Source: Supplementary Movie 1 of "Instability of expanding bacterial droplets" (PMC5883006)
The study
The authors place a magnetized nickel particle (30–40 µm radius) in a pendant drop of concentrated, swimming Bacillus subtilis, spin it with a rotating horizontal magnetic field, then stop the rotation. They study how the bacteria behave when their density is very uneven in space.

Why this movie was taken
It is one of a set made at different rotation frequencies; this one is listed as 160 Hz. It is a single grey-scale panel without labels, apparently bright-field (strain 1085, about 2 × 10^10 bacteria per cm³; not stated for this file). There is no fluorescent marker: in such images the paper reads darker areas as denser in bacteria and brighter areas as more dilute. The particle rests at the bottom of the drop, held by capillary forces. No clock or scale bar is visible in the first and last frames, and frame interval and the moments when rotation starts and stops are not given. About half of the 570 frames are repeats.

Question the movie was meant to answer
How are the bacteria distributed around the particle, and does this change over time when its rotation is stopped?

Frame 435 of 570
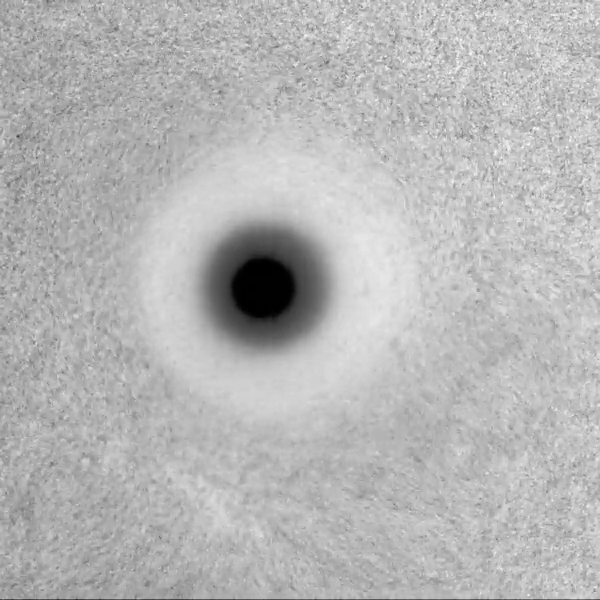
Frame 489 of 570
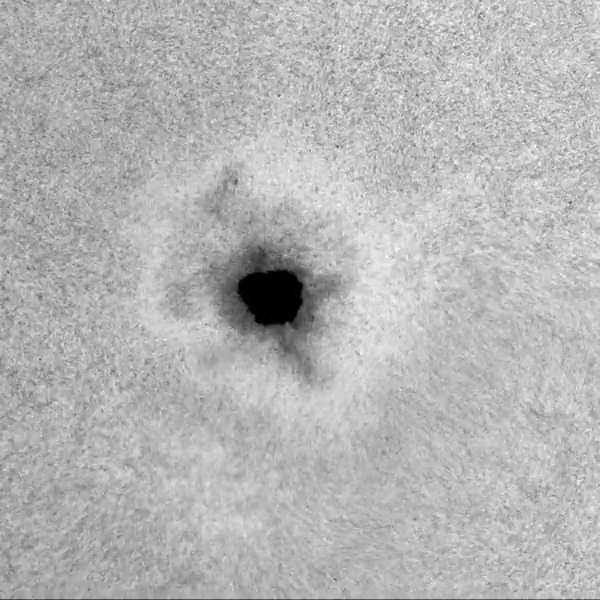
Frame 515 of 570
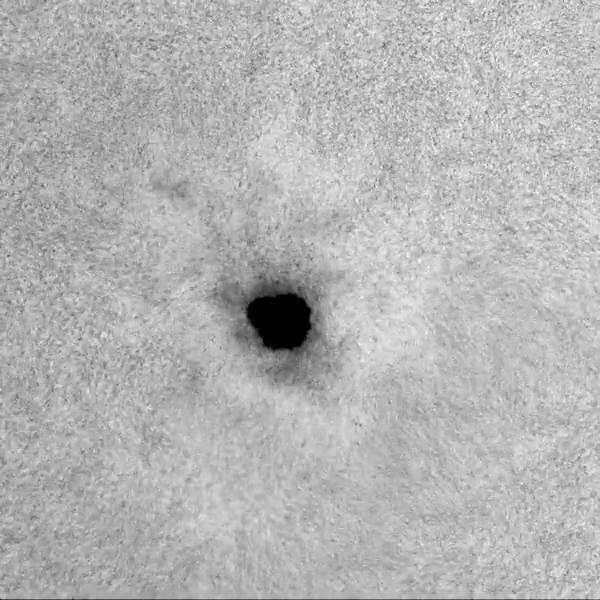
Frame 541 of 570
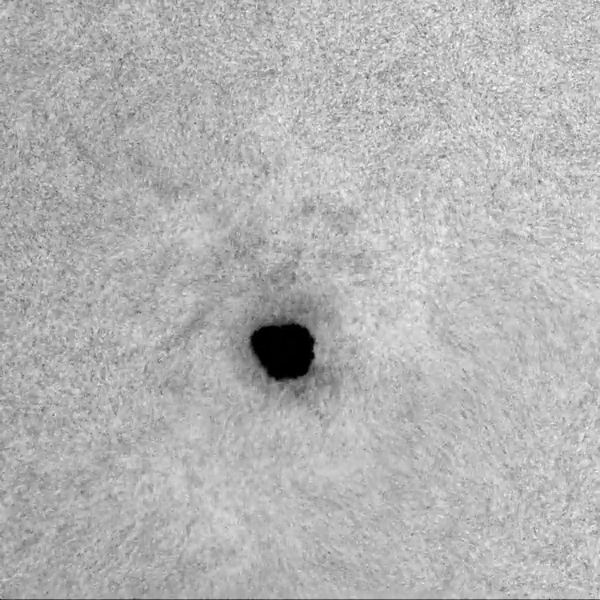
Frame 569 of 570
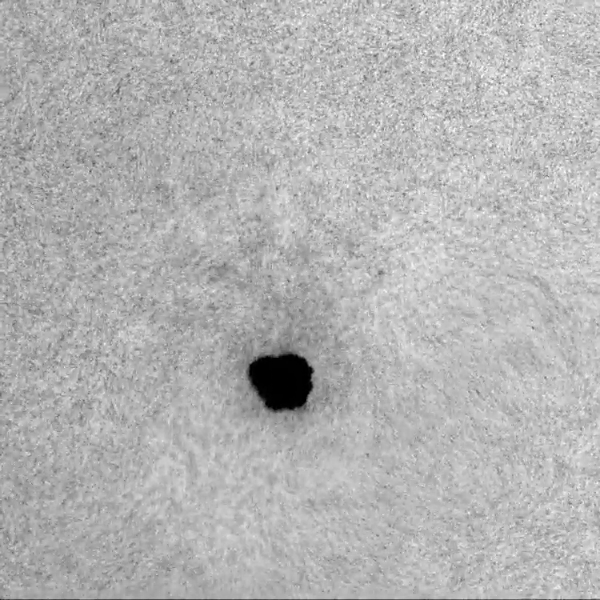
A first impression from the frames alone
A nearly round packed population breaks into about five unequal lobes instead of spreading evenly. Seen: the halo is smooth and almost circular at frame 455. By frame 471 it has several bulges, and by frames 487-489 these are separate plumes on different flanks. One runs ahead early, one elongates late on roughly the opposite side, and others stay short. Established: independent swimmers should blur a round edge symmetrically, while dense pusher-type swimmers can become unstable through alignment and self-generated flow. Inference: the spacing may be a selected wavelength set by halo radius, local density, or cell alignment left by the shear. The lobe count is approximate, and the irregular particle could seed some lobes.

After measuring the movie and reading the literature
Packed swimming bacteria burst outward in uneven lobes
In the two movies where a bead spun at 160 or 400 Hz is stopped, the smooth round disc of bacteria gathered around it breaks into several uneven plumes instead of spreading evenly, which is the instability this paper was written to report.

Not testable here: no immotile disc, smooth sphere or orientation image exists in these movies, and there is one stop per frequency. The cause is therefore the paper's model, not something I measured.

A spinning nickel particle gathers swimming Bacillus subtilis into a dense disc. The first reader saw this disc break into about five unequal lobes after the stop. That is real. Rotation ends between frames 455 and 457. Before, the edge radius varies by 1.1% around the circle; by frame 475 it varies by 13% and by frame 483 by 19%. Brightness contrast around the old edge rises from 1.3 to 12.3 grey levels, while a distant ring rises only from 2.5 to 3.9. The upper-left plume leads and the lower-right one lengthens late. "About five" is fair at frame 475, but the count runs from three to eight with threshold and time.

Lobes appear in 2 of 2 high-frequency stops, 160 and 400 Hz. At 40 Hz, presented as stable, I see no distinct plumes, and contrast scaled to disc darkness at 14 frames is about half that of the others. Yet relative edge roughness there is as high as in the unstable movies, partly because its edge is faint and the particle drifts. So the control is weaker than it looks.

Bulges feed their own growth, as the paper plots. In this movie outward velocity and curvature correlate at r=0.36-0.43 in three of four later intervals, and at 400 Hz at 0.41-0.49 in five of six, but weakly in the first frames.

The reader suggested that particle corners might seed lobes. At 400 Hz the first deformation resembles the particle outline (r up to 0.69), mainly in its two-fold part; at 160 Hz the match is weak and gone once plumes form. Corners may bias the start but do not explain the plumes. A shared laboratory direction was not found.

The source paper is about precisely this event. It calls this movie "unstable expansion", tracks the edge by angle (Fig. 3), gives a length of 50-100 um practically independent of frequency, and finds no instability below 100 Hz. It explains the burst by outward polar swimming from a slightly bent, aligned population (Fig. 5), with a simulation. My spacings, 66-69 and 88-98 px, are near that length if scaled by particle size.

The reader's alignment idea agrees with the authors. Its further idea, spacing set by halo radius or density, is untested and sits uneasily with the frequency-independent length. Later work cites the instability as known. The observation is sound, but it is the paper's headline result.

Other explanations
1. Angular particle biases the first deformation (about 25%; sole cause under 5%). For: at 400 Hz the early edge matches the particle outline, m>=2 r=0.56-0.69, p 0.01-0.02, shift 0-4 deg; 160 Hz weakly, r=0.34-0.38, p=0.04 at f457-459. Against: the best shift at 160 Hz is about 100 deg and r is about 0 by f475; at 400 Hz r=0.22, p=0.15 by frame 457; with m=1-2 removed no frame of either movie reaches p<0.05. p values are indicative only (smooth curves, many frames).
2. Passive residual flow after the stop (about 7%). Against: inertia should vanish almost at once at this scale (established), while lobes grow for about 20 frames. Not directly tested: no stopped disc of immotile cells exists in these movies, and dead cells stay uniform (Fig. 2d).
3. Drift of the particle and capillary or background flow (about 8% for lobes; likely for late asymmetry). The particle moves about 3 px between f457 and f471 while lobes appear, about 7 px by f483 and about 20 px by f500, so late frames are contaminated. At 40 Hz drift is also present.
4. Shared lab-frame direction or imaging bias (about 1%). Zero-shift correlation between the two movies' lobes was not significant (p 0.06-0.92).
5. Even spreading by independent swimmers (rejected as complete account at 160 and 400 Hz): contrast rises nearly tenfold in the main movie.

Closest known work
PMC5883006 (source, opened) is the nearest: same movie, same event, same claim, fuller explanation. Left over: only a mode spectrum and a particle-corner test, both inconclusive with one stop each.
PMC6299137 (passages opened): active-passive interfaces in Serratia swarms; interface velocity couples to curvature, and it cites the source's dense droplets "that expand in a violent instability when released". Differs: erosion of a passive domain.
PMC4792924 (passages opened): trapped Janus swimmers "explode" when an acoustic trap is turned off. Differs: synthetic spheres, ballistic-to-diffusive spread, no lobes in the passages read.
PMC6304124 (not opened): fingers in an active tissue droplet model.
PMC13490374 (not opened): bacterial turbulence deforming phase-separated droplets with a capillary interface.

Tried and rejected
Particle corners as seed of final lobes: correlation lost once plumes form.
Shared lab-frame lobe directions at 160 and 400 Hz: rejected.
One selected lobe number: threshold-dependent counts and broad mode growth.
40 Hz as a clean negative control by edge roughness: did not work. CV m>=3 is 0.068 at 14.5 frames (160 Hz 0.064, 400 Hz 0.048) and 0.138 at 30.5 (0.168, 0.137). At 40 Hz the edge is faint, its mean radius does not grow, and the drifting particle touches the ring in 11-45 of 180 directions from f136 on, but it is already rough at f124-128 before that contact. Ring contrast divided by disc depth separates better but not absolutely: 0.030 against 0.060 and 0.063 at 14 frames, 0.050 against 0.071 and 0.101 at 30. In the first 2.5 frames it is not lower at 40 Hz (0.026 against 0.016 and 0.011).
Velocity-curvature link in the earliest frames (main f457-463, 400 Hz f439-443): weak or absent.
The automatic halo-centre fit for 40 Hz in a check failed and was discarded.

